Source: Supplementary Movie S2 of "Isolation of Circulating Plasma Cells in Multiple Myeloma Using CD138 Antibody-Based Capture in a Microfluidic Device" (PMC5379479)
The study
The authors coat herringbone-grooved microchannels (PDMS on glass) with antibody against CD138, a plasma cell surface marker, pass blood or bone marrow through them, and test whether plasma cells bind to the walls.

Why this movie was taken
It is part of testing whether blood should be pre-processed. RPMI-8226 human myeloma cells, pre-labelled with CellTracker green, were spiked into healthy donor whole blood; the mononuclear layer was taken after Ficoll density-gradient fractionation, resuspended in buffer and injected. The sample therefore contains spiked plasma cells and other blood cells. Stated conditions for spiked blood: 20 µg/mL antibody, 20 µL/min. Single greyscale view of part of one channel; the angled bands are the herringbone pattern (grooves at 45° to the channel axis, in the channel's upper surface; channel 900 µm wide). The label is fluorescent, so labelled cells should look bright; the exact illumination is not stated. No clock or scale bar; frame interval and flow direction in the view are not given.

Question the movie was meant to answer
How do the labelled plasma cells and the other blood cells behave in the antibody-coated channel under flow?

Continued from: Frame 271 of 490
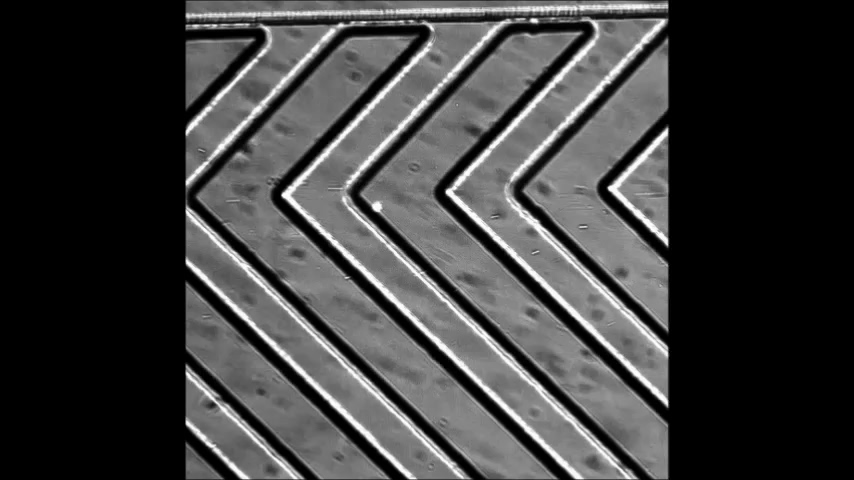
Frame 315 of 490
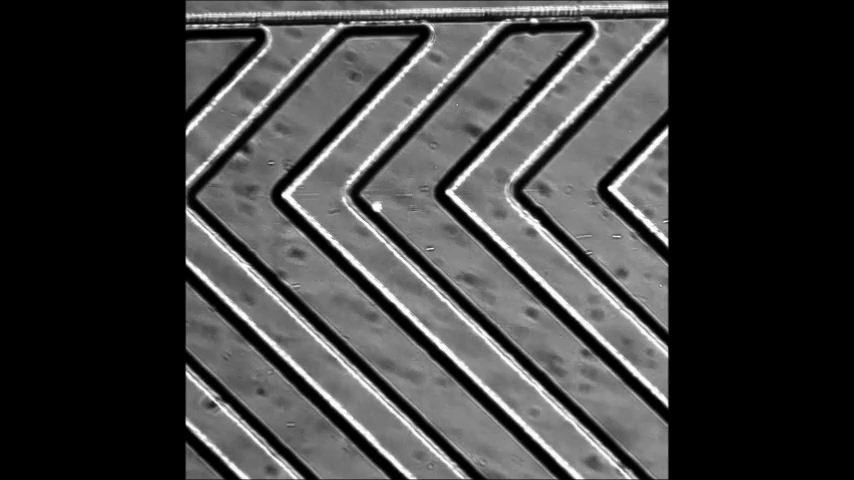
The flow is again traceable cell by cell, and its layers now separate by speed. An unlabelled ring-like cell near the candidate slides about three of its own widths outward at 45°. The ring-cell pair at the bend upstream also turns outward, covering roughly two-thirds of that distance, as expected nearer the dividing flow.

One short streak slants inward across a ridge, turns along the channel axis and travels nearly three times as far as the arm cell. A longer, fainter streak arriving later advances about twice as far per step and is about twice as long. If these matches hold, streak length scales with speed, so motion blur must contribute substantially and edge-on discs alone are insufficient. Their narrowness still suggests thin or edge-on bodies, possibly red cells.

The candidate myeloma cell does not shift while streaks pass along the line of bends close beside it. Attachment is further supported, not its CD138 specificity; no new arrest is visible.

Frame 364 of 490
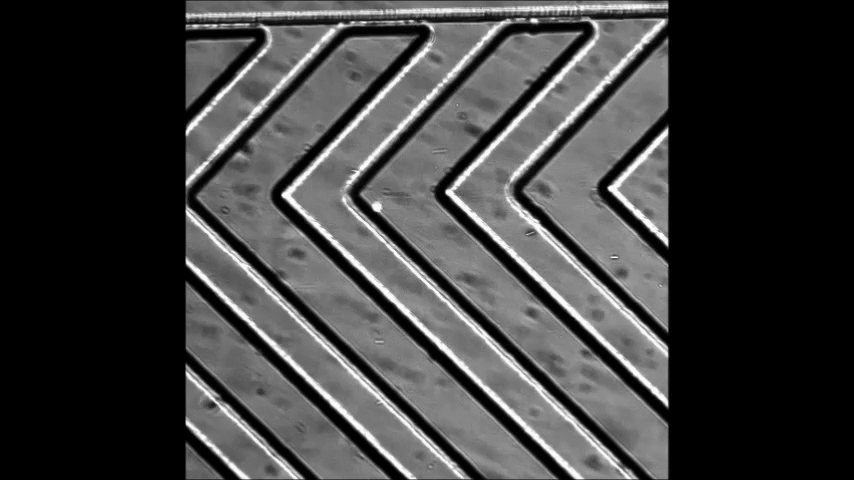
The grooves collect and slow cells at the bends while one small body in the faster layer appears to turn over as it travels. It advances evenly by about one ring-cell width per step, yet switches between a narrow bar and a small rounder, darker body. Steady motion blur cannot explain that; a flat cell such as a leftover red cell flipping in shear would, as red cells are known to do at low shear (PMC8767062), and drift through focus is possible. Neighbouring streaks do not share this: they keep their bar shape, and one stepping about twice as far is about twice as long. Most streaks here are therefore still best read as moving cells smeared along their paths.

On the line of bends, such long streaks give way to a compact dark body that joins a creeping ring-like cell, and a small group ends up at the next bend. If these are the same cells, they slow as flow lifts them into the groove, as I suspected.

The ring cell near the candidate myeloma cell slides about four of its widths outward at 45°, and the pair upstream again covers about two-thirds of that distance. The candidate does not shift. Attachment remains likely, CD138 specificity untested; no new arrest is established.

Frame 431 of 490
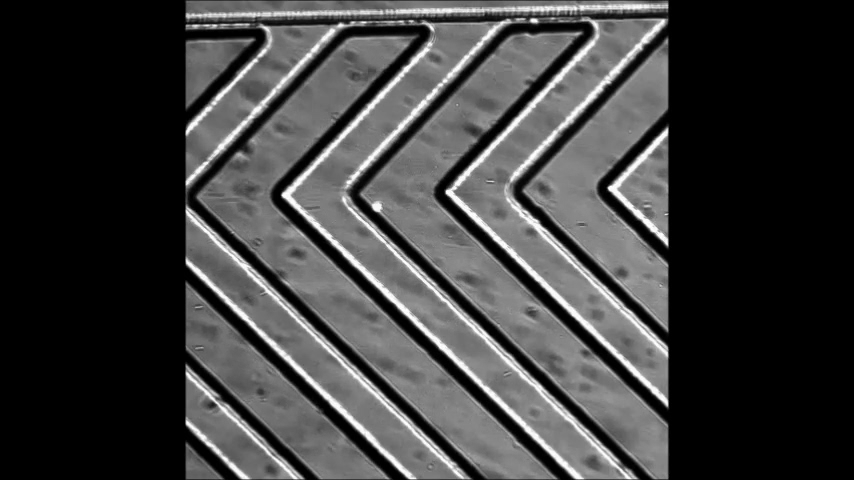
The grooves continue to draw unlabelled cells away from the bends, and the candidate myeloma cell still does not yield. At the upstream bend, a ring-like cell slides four to five of its widths outward at about 45°. In an opposite arm, another heads toward the side wall while nearby short streaks cover about twice its distance. Uneven streak steps probably reflect repeated images, since different streaks pause together.

On the line of bends, a long faint line again gives way to compact dark bodies at the next bend, which then disperse. This repetition supports cells rising into slower groove fluid, although their identities are not continuous.

One dark ring-like body near the side wall also stays put and gains a close neighbour at the end, too briefly to call an arrest. Unlabelled material can therefore be retained too: the candidate's attachment is well supported, its CD138 specificity is not.

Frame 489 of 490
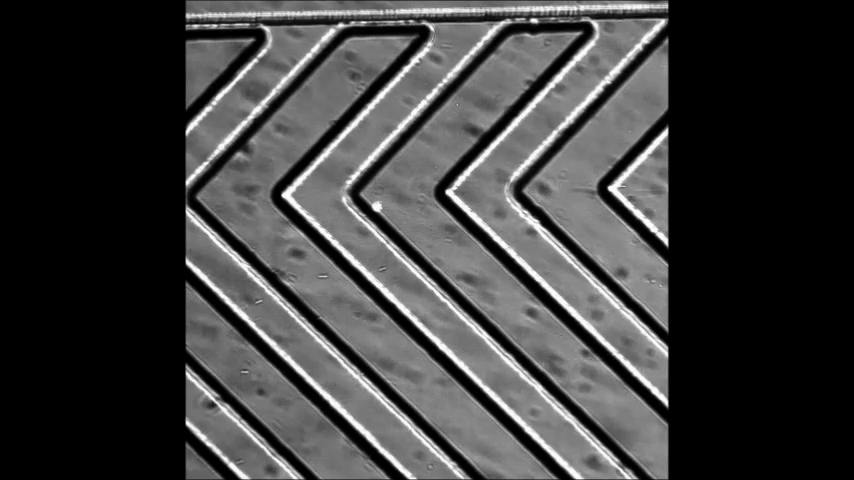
The channel ends as it ran: fluid sweeps unlabelled cells through while the candidate myeloma cell, fixed beside its groove bend, resists displacement. Two ring-like cells slide outward at about 45° down opposite groove arms, by roughly four to five of their own widths, and another follows toward the side wall. A short streak in the ridge and groove region advances about three times as far per step, again supporting a faster layer at another depth.

Just upstream of the candidate, within about two of its diameters, a faint ring-like cell creeps less than one cell width over the same stretch. It is not arrested, but it shows how slow the fluid can be at this bend at its depth, so part of the candidate's persistence may reflect a weak pull.

The close neighbour of the stationary dark body near the side wall is gone, so it was passing rather than arresting. A sliding ring cell now approaches that body, but its contact is unresolved.

Most visible unlabelled cells therefore move without lasting arrest, as expected if they lack CD138, though some dark material also remains stuck. The candidate was already in place at the start, so this movie shows persistence, not capture. One cell identified by brightness, without an uncoated or control-antibody channel, cannot establish CD138-specific binding or capture efficiency.

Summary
The herringbone channel keeps stirring blood cells past its antibody-coated walls, where a CD138-bearing myeloma cell could bind. The movie has no clock, so times are frame numbers. One very bright round body, probably a CellTracker-loaded RPMI-8226 cell, sits beside a groove bend at frame 1 and is still there at frame 489, shifted by less than a twentieth of its diameter. Unlabelled ring-like cells move past it: they creep where flow divides at the bends, then slide outward at about 45° along the groove arms. Between frames 71 and 155 a loose doublet follows this path, its two cells spreading apart and then travelling in parallel. Short streaks cross the ridges inward roughly two to three times faster. They point along their paths and are longer the farther they step, so most are probably cells at another depth blurred by motion. The recording is blank at frames 266–270; at 271 different cells are moving, so an unknown time was cut. Cells again move without clear lasting arrest through the end, somewhat fewer at a time (about 31 moving bodies per image, against about 40 early on), while some unlabelled dark material stays fixed throughout.

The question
The movie answers partly. Most visible unlabelled cells pass without lasting arrest (frames 8–265 and 271–489), as expected if they lack CD138. The single labelled candidate, which the authors describe as a captured plasma cell, stays fixed despite cells moving close by (frames 71–97, 219 and 315) and across the cut, so attachment is likely. Its arrival was not recorded, its identity here rests on brightness, and no other labelled cell passes, so the movie shows persistence rather than capture or efficiency. In the companion recordings, with buffer and with unprocessed blood, one labelled cell stays while another is carried past, so being a labelled plasma cell does not guarantee capture, and these clips cannot rank the two blood treatments. Fixed dark material shows that stillness is not proof of specificity. CD138 dependence and the value of Ficoll pre-processing need an uncoated or control-antibody channel and counts of cells held and passed in each sample.

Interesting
First, one small body alternates between a narrow bar and a rounder dark form while moving evenly (frames 325–356), and a slow ring cell in a groove arm turns briefly into a dark spot and back (frames 245–265). These could be flat cells turning over, perhaps red cells left behind by Ficoll. I am moderately confident of turning, less of identity; drift through focus is possible. High-speed imaging with glycophorin A staining would test both.

Second, the retained candidate sits by a bend, where passing cells often slow; near the end a faint ring-like cell beside it creeps less than one cell width while arm cells travel four to five (frames 431–489). Low shear and repeated wall contact might favour bond formation there, but would also make holding on easier. With one cell, this is only a suggestion. Mapping many captured cells against measured flow and depth, with blocked-CD138 controls, would test it.

Third, dark patches and a ring-like body near the side wall persist among moving cells. They could be non-specifically stuck cells, perhaps monocytes holding antibody through Fc receptors, or merely surface deposits. I am confident they persist, but unsure what they are. Focus stacks, CD14 staining, Fc blocking and an isotype-antibody channel would distinguish these.

